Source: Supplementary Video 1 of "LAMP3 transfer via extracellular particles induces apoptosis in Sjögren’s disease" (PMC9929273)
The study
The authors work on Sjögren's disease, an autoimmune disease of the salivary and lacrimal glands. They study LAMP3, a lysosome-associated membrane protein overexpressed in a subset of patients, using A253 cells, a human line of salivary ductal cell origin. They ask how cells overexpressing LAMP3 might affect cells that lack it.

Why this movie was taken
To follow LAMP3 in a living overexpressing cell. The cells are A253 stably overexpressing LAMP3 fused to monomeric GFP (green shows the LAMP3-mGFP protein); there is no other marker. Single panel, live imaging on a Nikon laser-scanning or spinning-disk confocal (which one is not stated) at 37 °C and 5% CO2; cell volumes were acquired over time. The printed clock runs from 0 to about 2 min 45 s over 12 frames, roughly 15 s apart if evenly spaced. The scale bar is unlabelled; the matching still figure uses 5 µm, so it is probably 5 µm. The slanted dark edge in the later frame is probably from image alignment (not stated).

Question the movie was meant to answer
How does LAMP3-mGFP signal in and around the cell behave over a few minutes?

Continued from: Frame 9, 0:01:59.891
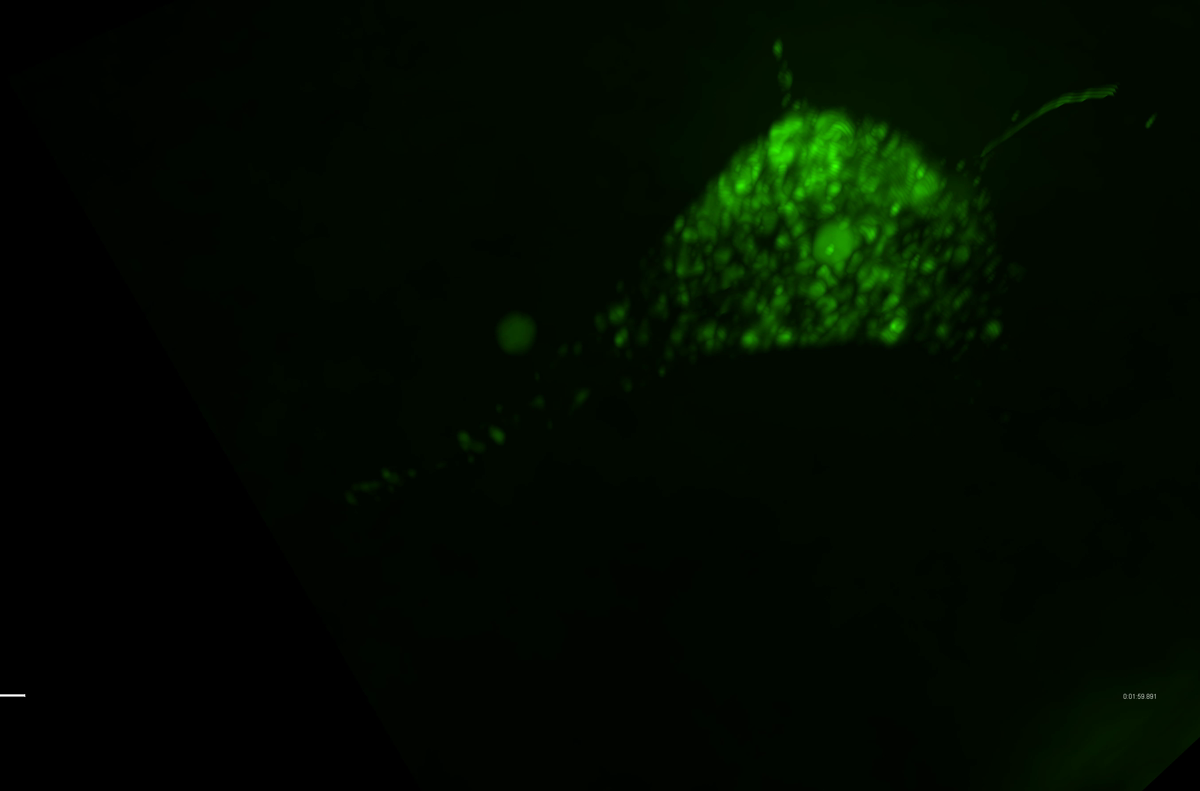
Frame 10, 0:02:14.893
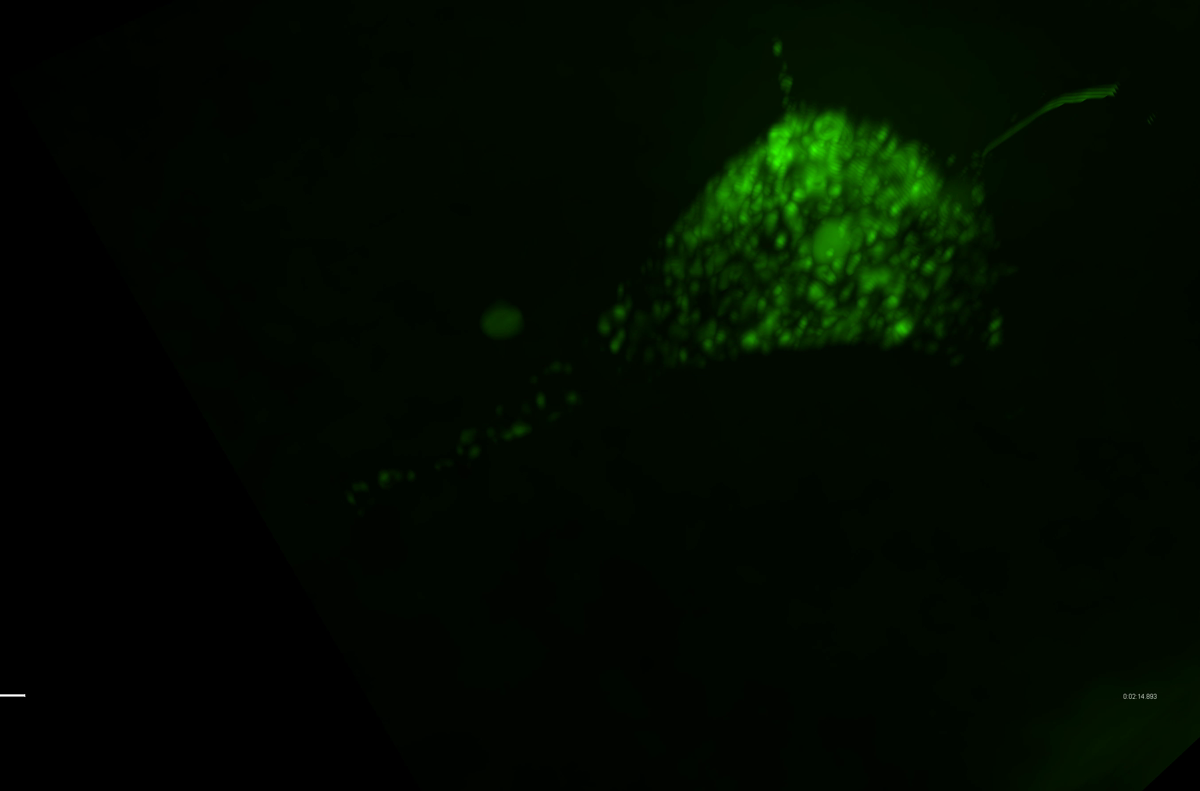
The free LAMP3-mGFP body has nearly stalled and turned back: it moved only about half its diameter in 15 s, slightly away from the cell. Such a reversal is hard to reconcile with steady pulling along a tether or with attraction, and fits weak, shifting flow in the medium. It is distinctly oval even at this slow speed, so its changing outline is probably its own shape as it turns. It still has not touched the cell, and its origin is no clearer.

Inside, the large round body stays near its new position. Two bright spots now lie over its face or rim, in the places the two small neighbours have held within the cell all along. They are therefore more likely compartments at another depth than patches of its own membrane, and fusion is not shown.

The process is where traffic shows most. Puncta that bridged its base have gone from view, leaving a gap between a small cluster at the cell body and several puncta farther out. One of the pair I called parked is no longer in place; a bright elongated punctum now lies closer to the cell body, perhaps the same one moving inward. The tip puncta have barely moved, so pausing seems temporary for some compartments and longer for others.

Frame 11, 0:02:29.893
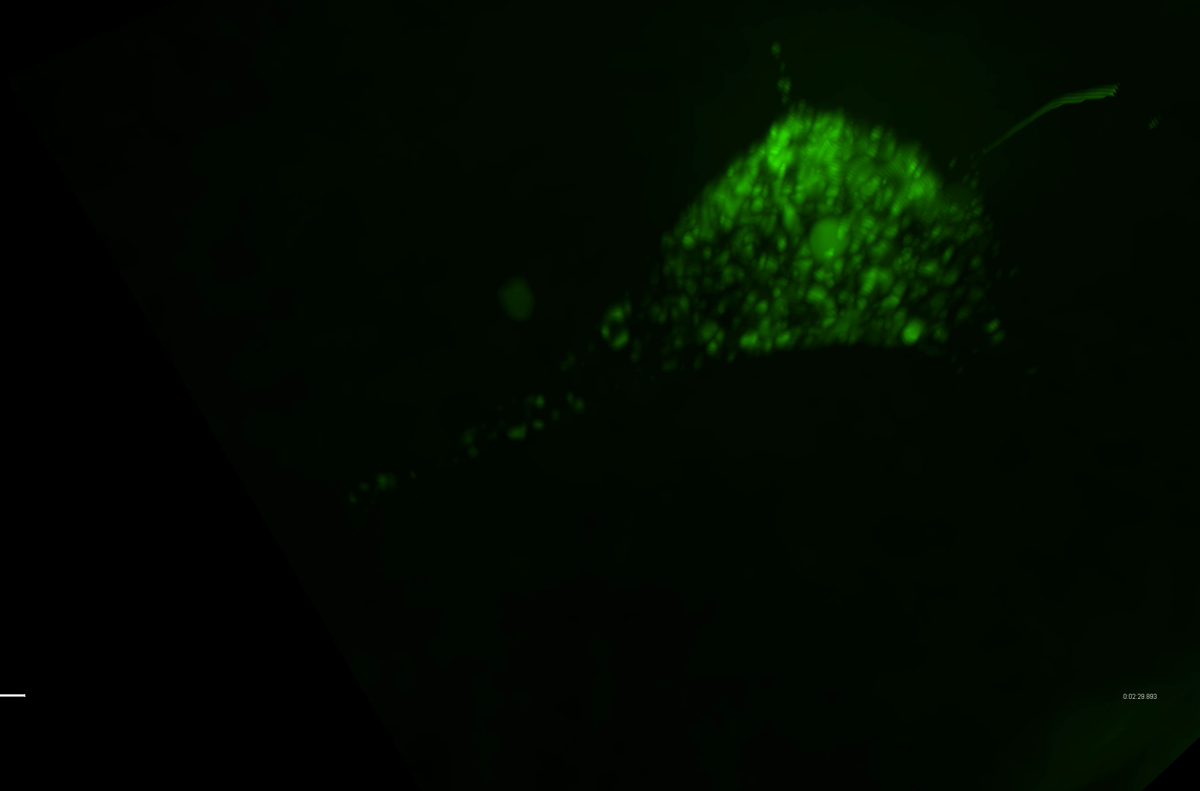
The free LAMP3-mGFP body has changed course again, moving about two-thirds of its diameter, mostly sideways past the cell and slightly nearer to it. Its oval outline has turned from wide to tall, so it is probably tumbling or deforming. Its signal drops by a further third, continuing a fall that began after 1:15 and has now taken about three-quarters of its brightness. The cell dims far less, so bleaching alone does not explain this; leaving focus is likelier. Contact is still not visible.

At the base of the process, puncta that were grouped in an open arc 15 s ago now form a ring with a dark centre. They may be gathered around an unlabelled vacuole, or may partly outline one enlarged endolysosome whose LAMP3 lies in its limiting membrane. A streak again runs from the crowded margin toward the large round body, in a place where similar streaks have shown since early in the movie; compartments lined up on a lasting microtubule track, or a membrane tubule, would explain that. The large body still carries its bright spots without visible merging. Near the concave edge, a long-standing bright compartment looks larger and rounder, compatible with fusion but also with overlap.

The elongated punctum I suggested was moving inward has stayed put, so any run has paused.

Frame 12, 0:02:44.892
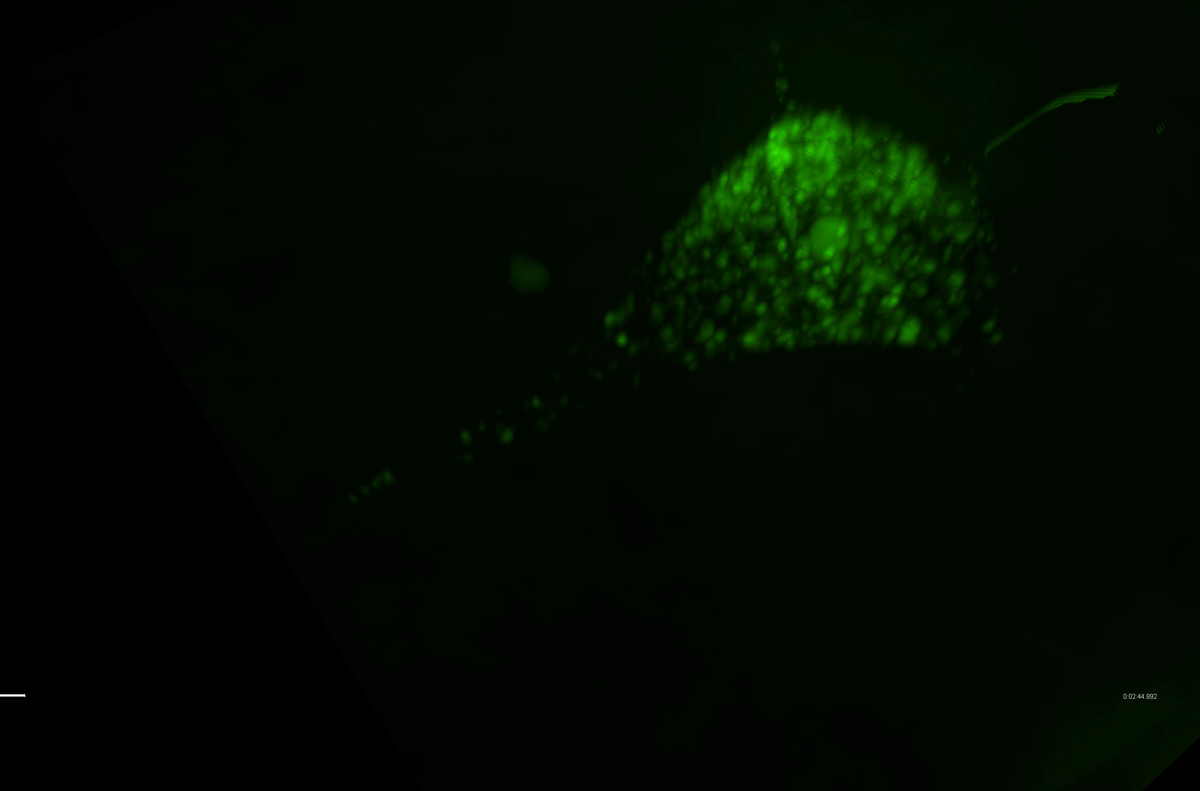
The LAMP3 compartments at the base of the process have separated again: the ring has opened into two bright puncta and a short strand. That makes one enlarged endolysosome, which I allowed for earlier, less likely than a passing gathering. The rounded compartment near the concave edge has also become blockier and less distinct, weakening the hint of fusion there.

Other structures last longer. The streak toward the large endolysosome remains, favouring a track or tubule over chance alignment, and that body still carries bright spots without visible merging. In the process, the elongated punctum has shifted slightly outward, against a sustained inward run, while the tip puncta hold their places.

The free LAMP3-mGFP body drifts on past the cell, still dim and changing shape, and does not touch it. Over the movie, some LAMP3 compartments moved in every interval, most clearly in the process and at its base, while roughly half of those in the cell interior kept their places from one frame to the next. LAMP3-positive material appeared outside the cell, but neither its shedding from this cell nor its uptake was captured.

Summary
LAMP3-mGFP in this ductal-line cell fills a dense population of puncta, as expected for late endosomes and lysosomes. Motors probably carry these along microtubules, bringing them close enough to dock or fuse. Between 0:00 and 2:45 the cell kept its overall shape and its crowded margin. In each 15 s interval roughly half of the brighter interior puncta kept their places, while the rest moved, vanished or appeared; the long process and its base changed more. There, some puncta paused near the tip and others regrouped, and a temporary ring at 2:30 opened by 2:45. The large round body, probably one swollen endolysosome, moved about half its diameter relative to the cell, mostly in one jump toward the crowded margin between 1:45 and 2:00. It slid past two small neighbours that stayed put, so their contact was more likely overlap in depth than docking. Outside, a LAMP3-positive body appeared briefly at 0:30. Another appeared beside the process tip at 1:15, approached the cell until 2:00, reversed slightly, then drifted past, losing about three-quarters of its brightness. The cell dimmed gradually over the movie, probably through bleaching, so faint puncta disappearing need not mean loss.

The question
The movie answers this partly. Inside the cell, LAMP3 signal stays in discrete compartments, of which some move within 15 s and many are parked; comparing 0:00, 0:45 and 2:45 shows this best. Outside, LAMP3 signal occurs as free bodies (0:30, and 1:15 to 2:45) and on thin strands near the margin, where a side streak at 0:30 showed that one outlying punctum was probably still connected to the process. The later body's changing speed and heading between 1:30 and 2:45 fit drift in the medium. The origin of this material is unanswered, because no frame shows it leaving the cell and the 15 s gaps could hide release. Exosomes of about 0.1 µm would be hard to detect here, and the scale bar is cut by the image edge, so sizes are only relative. No recipient is visible, so transfer to cells lacking LAMP3 is not tested.

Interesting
First, the free body is about as large as the big endolysosome and evenly filled. It could be a shed large vesicle, an apoptotic body or a cell fragment; LAMP3 overexpression is known to raise apoptosis in A253 cells and to release autoantigens in extracellular vesicles [PMC7494869]. I am fairly sure it is free, but unsure of its source. A similar smooth, rounded body bulges at the cell margin below the curved fibre from the start and shifts along it; it may be a bleb. A membrane dye, annexin V and differently tagged neighbouring cells, imaged every second, would help.

Second, LAMP3-positive pieces beyond the end of the curved outer fibre shorten from 0:15 on, until a single small, faint one remains slightly farther out at 2:45. It might be material detaching from a retraction fibre. Confidence is low, as the fibre's abrupt end may be an imaging edge. A membrane marker and a wider volume would test this.

Third, the large endolysosome stays level for 1:45, then jumps toward the crowded margin, near a streak seen on and off all movie. In other cells osmotically swollen lysosomes diffuse less but are still carried at normal speeds [PMC3908945], so a motor-driven move is plausible. That LAMP3 overload swells endolysosomes is a guess; comparing sizes with low-expressing cells would test it, and nocodazole would show whether the jump needs microtubules. A depth series would show whether this body lies inside the cell or on its surface.

